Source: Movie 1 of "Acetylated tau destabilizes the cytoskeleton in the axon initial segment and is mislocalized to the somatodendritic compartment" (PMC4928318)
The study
The authors ask whether tau acetylation at lysines 274 and 281 affects the cytoskeleton of the axon initial segment and where tau is found in neurons. They compare wild-type tau with mutants that mimic (K274/281Q) or block (K274/281R) acetylation.

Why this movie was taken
It is the wild-type tau example, paired with a K274/281Q movie. A cultured rat hippocampal neuron expresses human tau fused to mEOS2, which turns red when illuminated at 405 nm. A roughly 30 µm stretch of axon about 30 µm from the cell body was converted (the paper variously places it in or beyond the axon initial segment). Only the red, converted tau is shown, here in greyscale. Live spinning-disk confocal, 37 °C, single panel, one image every 30 s for 25 min after conversion. The caption mentions a dashed circle at the cell body and a 10 µm scale bar, but neither is visible in the two frames checked; no clock is visible there.

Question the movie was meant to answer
How does the distribution of converted wild-type tau change over time along the axon and at the cell body, if at all?

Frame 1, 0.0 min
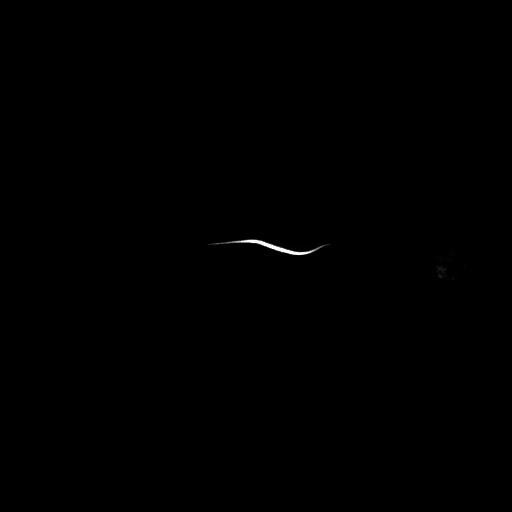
The axon of this cultured hippocampal neuron holds a pulse-labelled population of wild-type human tau, and the experiment will follow where that population goes. Tau binds along axonal microtubules through its repeat domain. In other live-cell work each binding event lasts well under a second, so molecules alternate between brief attachment and diffusion and can spread along the axon within minutes. Toward the cell body lies the axon initial segment, where ankyrin G, spectrin, actin and bundled microtubules have been proposed to keep tau from flowing back into the soma. Lysines 274 and 281 sit in the repeat domain, so wild-type tau, in which they are unmutated, provides the reference for the acetylation mimic.

Just after conversion, converted tau-mEOS2 fills one short, continuous length of axon, and the axon on either side is dark. Both ends of the segment taper, with the longer tail on the side away from the probable soma; this could be early diffusion, the edge of the illumination or the axon leaving focus. A faint patch roughly one segment length away is probably the cell body, its weak signal more likely background than arrived tau. The segment's core is saturated, so early losses there could go unseen.

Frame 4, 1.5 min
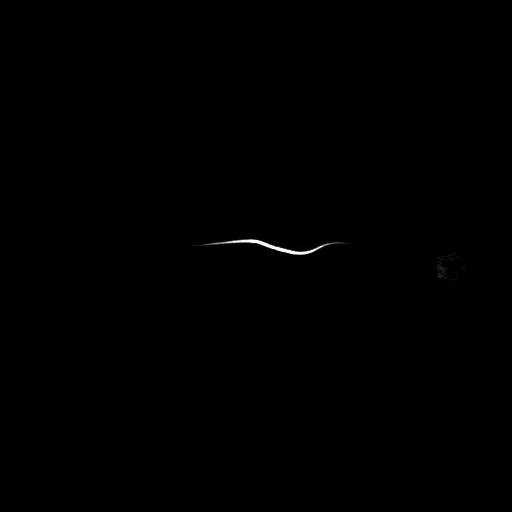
Converted tau is already leaving the segment where it was labelled and spreading along the axon in both directions. The tail on the side away from the probable soma brightens and lengthens, and the somatic-side tail lengthens somewhat more, advancing by a similar amount in each image. The axon therefore continues beyond both original tapers, so loss of focus is a poor explanation for them; early diffusion fits better.

Smooth, two-way extension with no separate moving packets suggests diffusion slowed by brief microtubule binding, although 30 s sampling could miss fast carriers. The greater somatic-side reach is not evidence of directed transport, because visible ends depend on starting concentration and detection threshold. The middle of the core narrows slightly, consistent with tau leaving, but saturation and possible bleaching prevent an estimate.

Tau shows no sharp stop toward the soma yet, and a dark stretch of axon still separates it from the faint patch there. That patch nearly doubles in summed signal and grows into a broken ring about 10 µm across, which fits a cell body, while its brightest spots change less. A few fast, unbound tau molecules could arrive ahead of the visible tail, but signal this faint may also be under-recorded in the first image.

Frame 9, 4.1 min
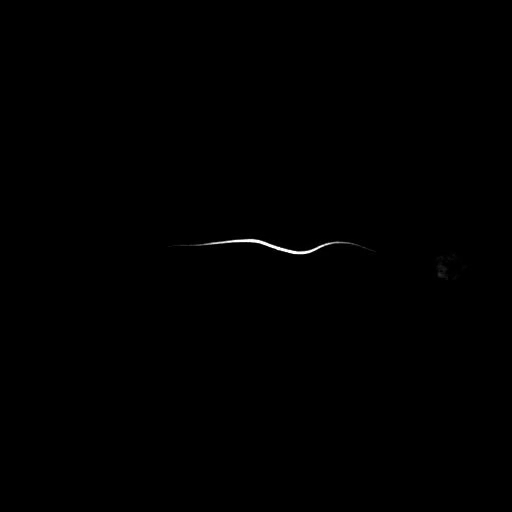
Wild-type tau keeps spreading both ways along the axon, and over this interval both visible ends advance by about the same distance. The tail away from the probable soma makes most of its gain within the first minute, while the somatic-side tail advances in uneven steps. The somatic side keeps the larger share of signal beyond the original ends, probably because tau was converted closer to full strength up to that edge. Because these faint ends sit near the detection limit, a jump there need not mean a burst of transport. Both tails remain smooth gradients with no travelling peak, which still favours diffusion interrupted by microtubule binding.

The labelled core stays in place but narrows slightly. This probably reflects falling tau fluorescence rather than a thinning axon, with export and bleaching both possible contributors.

Tau has entered more of the axon toward the soma without piling up at any edge, so no barrier shows along the stretch reached so far. A dark gap remains before the faint patch, which holds its new level instead of continuing to brighten, so sustained tau entry into the soma is not detectable.

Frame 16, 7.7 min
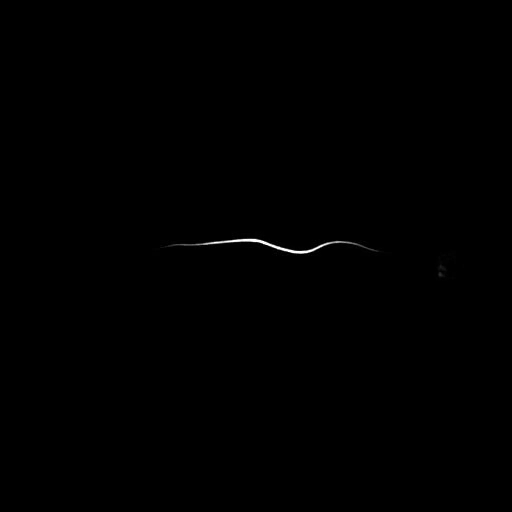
Wild-type tau is still spreading both ways, but its visible ends now advance more slowly, as expected when diffusion flattens the gradient driving it. The tail away from the probable soma holds its length for about a minute, lengthens by 6.1 min, then gains little. On the somatic side, the main tail gains little, and a very faint extension beyond it comes and goes. Behind the tips tau keeps accumulating: signal rises about 2.4-fold beyond the original end on the far side and about 1.6-fold on the somatic side, so tau is filling these stretches even when the ends seem still.

The labelled core narrows a little more but remains by far the richest region, consistent with repeated microtubule binding slowing escape, although saturation hides its true profile.

Toward the soma, the main tail now ends rather steeply, a little under halfway across the originally dark gap. This could be an ordinary advancing front or the first sign of a fixed change along the axon, and tau does not build up into a peak there. The slowing is not by itself evidence of a barrier, because the opposite tail slows too. The patch at the probable soma loses almost half its summed signal, perhaps through bleaching, which argues against sustained tau arrival.

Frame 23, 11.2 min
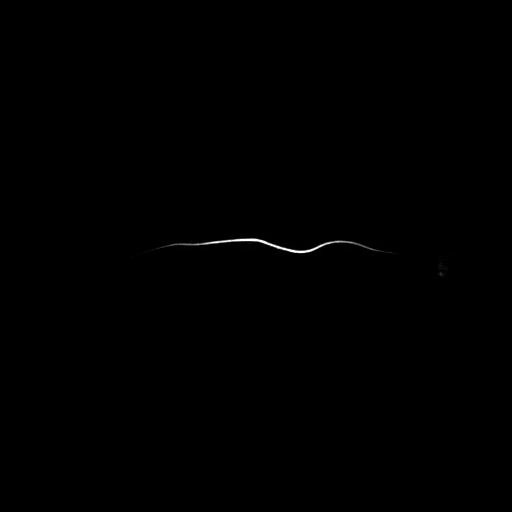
Wild-type tau keeps advancing on both sides, and a fixed step in signal now appears on the way to the soma. On the somatic side, the faint extension that flickered before becomes persistent by about 8.7 min, and tau signal in that stretch then rises further even as the faintest visible end stays in place. The opposite tail lengthens in steps through 11.2 min, each close to the detection limit, so they need not be transport bursts.

Nearly halfway across the originally dark gap, tau signal falls to about a quarter within a short length of axon, and the fall stays in one place while the signal on both sides of it rises. On the far side, the same fall in signal is spread over a longer stretch. Slower passage of tau could produce such a step, but so could an axon that thins, leaves focus or offers fewer binding sites there. Tau crosses the step, and no peak builds up in front of it, so a barrier is not demonstrated.

The labelled core narrows slightly again, consistent with continued export plus bleaching. The patch at the probable soma loses about another third of its signal, giving no sign of tau arriving across the remaining dark gap.

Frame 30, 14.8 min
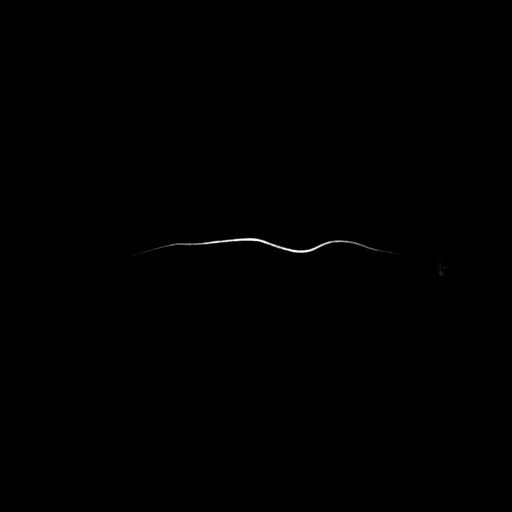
Wild-type tau is now mostly filling axon it had already reached. Away from the probable soma, the outermost stretch goes from broken and barely detectable to a continuous faint line by 13.8 min, with its summed signal roughly tripling over the interval, while the faintest visible tip gains little. Bleaching can only dim the signal, so this brightening means that tau is still arriving.

Toward the soma, the visible end only flickers around one position and the tail behind it holds roughly steady, so supply there may be balancing onward spread and bleaching. The two sides now differ, and the steep fall in signal stays where it was, with tau beyond it at a little over a quarter of the level before it. Hindered passage remains possible, as does a local change in axon calibre or focus, and tau still does not pile up in front of the step.

Part of the labelled core dims enough to show grey between brighter stretches by 14.8 min, so its loss is no longer fully hidden by saturation; export and bleaching probably both contribute. The probable soma shows no sustained brightening, so no tau arrival is detectable there.

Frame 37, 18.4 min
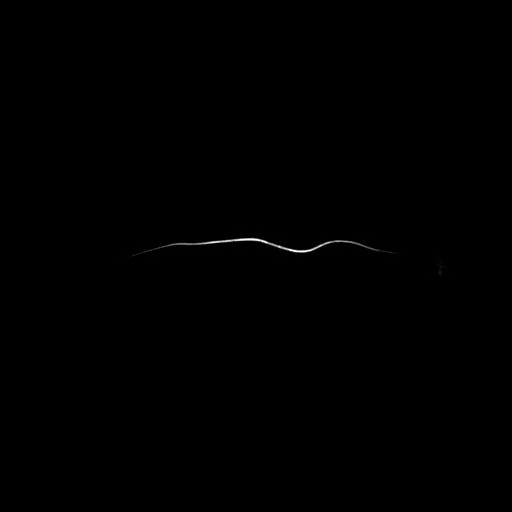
Wild-type tau is now close to a slow redistribution, with the labelled core still giving up signal while the far tail goes on filling. The core dims over more of its length, and its middle falls below saturation, leaving grey axon between two brighter stretches. Export and bleaching both probably contribute.

Within that dimmer stretch, one small bright spot stands out from about 15.8 min and stays in place through 18.4 min, roughly 10 to 25% brighter than the axon beside it. It is therefore not a moving tau packet. It could be a slight axonal swelling or a local concentration of tau, perhaps visible only because its surroundings have dimmed.

Away from the probable soma, the outermost stretch gains about half as much signal again, and very faint tau appears intermittently farther out, so spread on that side continues. Toward the soma, the tail before the step starts to lose signal, while the dim stretch beyond it holds its level. A faint extension appears around 16.3 min but does not last. Hindered passage remains possible, though tau does not pile up before the step. The patch at the probable soma dims again, so no tau arrival is detectable.

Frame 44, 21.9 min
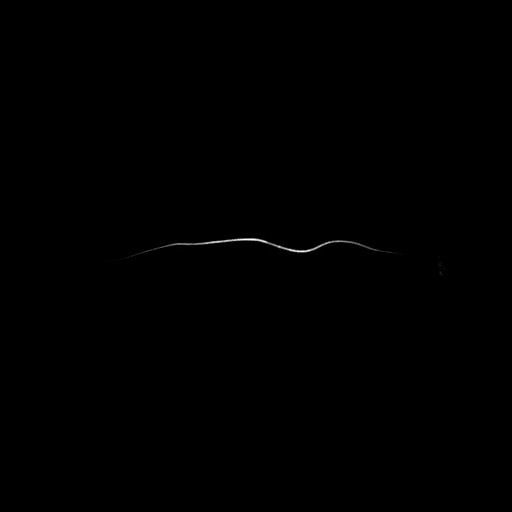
Converted wild-type tau is still slowly draining or bleaching from the labelled core, while the far tail creeps outward and keeps gaining signal. Since bleaching cannot add signal, tau is still being delivered to that outermost axon. Much of the core is now below saturation, and the two brighter stretches on either side of its middle dim as well. Tau leaving through the two ends should not by itself hollow out the centre, yet the middle, which had the broadest saturated band just after conversion, is now about one-third dimmer than its flanks. A thin piece of axon that was heavily converted and has since spread its excess would fit, as would fewer tau-binding sites, stronger local bleaching or a slow focus change.

The small bright spot stays in place and dims roughly along with its surroundings. A slight swelling that exchanges tau with the neighbouring axon fits this, but bleaching of a fixed deposit would also.

Toward the soma, a very faint extension shows at 21.9 min, no longer-lived so far than earlier flickers. The steep fall in signal stays in the same place without tau piling up before it, and the probable soma does not brighten, so hindered passage remains possible but unproven.

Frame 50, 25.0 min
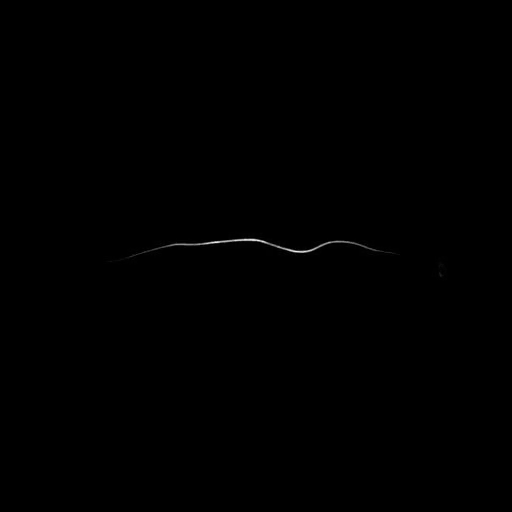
By 25 min, wild-type tau has spread well beyond the labelled segment in both directions, with no detectable arrival at the probable soma. The tail away from the soma is still gaining signal and has become steadier at its outer end, where it fades into dark field at the detection limit, so tau delivery to that side has not finished. On the somatic side, the faint extension at 21.9 min does not last, and the visible end flickers around its earlier position. The tail before the step slowly dims, and the stretch beyond it stays at about a third of that level.

The labelled core dims a little more, through export and probably bleaching, yet remains richest, consistent with repeated microtubule binding slowing escape. The small bright spot almost fades into its surroundings by 25.0 min. Uniform bleaching of a fixed deposit should have preserved its contrast, so tau dispersing locally or a slight focus change fits better.

The patch at the probable soma only flickers, at well under half its starting signal. Hindered somatic passage remains possible, but tau never piles up before the step and the last dark gap is not visibly crossed, so this movie alone cannot demonstrate a barrier; the K274/281Q movie provides the needed comparison.

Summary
Tau in this axon probably alternates between brief microtubule binding and diffusion, so a labelled population spreads while much of it lingers. At 0 min, converted wild-type tau fills one short axon segment. By 4.1 min it extends about equally far beyond both original ends as smooth gradients without travelling peaks, favouring hindered diffusion over visible packet transport. Spread then slows as the gradients flatten. From about 8 to 11 min a fixed, steep fall in signal appears on the somatic side, nearly halfway across the originally dark gap; tau passes it but stays at about a quarter to a third of the level before it. The faintest somatic-side signal stops about two-thirds of the way across the gap. After 11.2 min the somatic tail holds and then slowly dims, while the opposite tail keeps gaining signal to 25.0 min. The labelled core narrows and dims, through export and probably bleaching, but remains richest at 25.0 min. The faint patch at the probable soma brightens nearly twofold in the first 1.5 min, holds until about 5 min, then fades to well under half its starting signal.

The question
The movie answers this partly. Converted wild-type tau redistributes both ways along the axon, fastest early (0.0 to 4.1 min), and continues more slowly to 25.0 min. It moves toward the soma but produces no sustained somatic signal. In the paired K274/281Q movie the soma brightens throughout, by more than tenfold, and starts before the axon beside it is visibly filled. The dark gap here therefore need not be free of tau; the fading soma is the stronger evidence against detectable accumulation. The early brightening of the patch could be a small fast fraction of tau or faint signal under-recorded in the first image. All this is compatible with a barrier in the initial segment but does not prove one, because tau never piles up before the step. Saturation, bleaching and detection limits prevent firm quantification, and one cell of each kind cannot establish the effect of acetylation.

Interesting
First, a stationary step divides the somatic-side tail, and that side stops gaining after about 11 min while the opposite side continues. Tau passage may be hindered there, or microtubule binding, axon calibre or focus may differ. Confidence is high for the step and the asymmetry, low for a barrier. Converting segments at several distances from the soma, with ankyrin G labelling and volume imaging, then repeating after ankyrin G loss, would test this.

Second, tau spreads slowly. If the labelled segment is about 30 µm, the widening corresponds to roughly 0.1 to 0.2 µm²/s, biased by saturation and undetected faint tails. About 11 µm²/s is quoted for pseudophosphorylated tau in cultured rodent neurons (PMC8345857). Strong effective binding, or perhaps self-association of the tag, could explain the difference. Confidence is moderate. Unsaturated imaging of binding-deficient tau, a strictly monomeric tag and free mEOS2 would separate these.

Third, the core's middle goes from the brightest to the dimmest part of the core, and a stationary spot there stands out from 15.8 min before almost fading by 25.0 min. This may reflect local calibre, uneven bleaching, focus or transient tau retention. Confidence is low; co-imaging a volume marker and microtubules would test it.

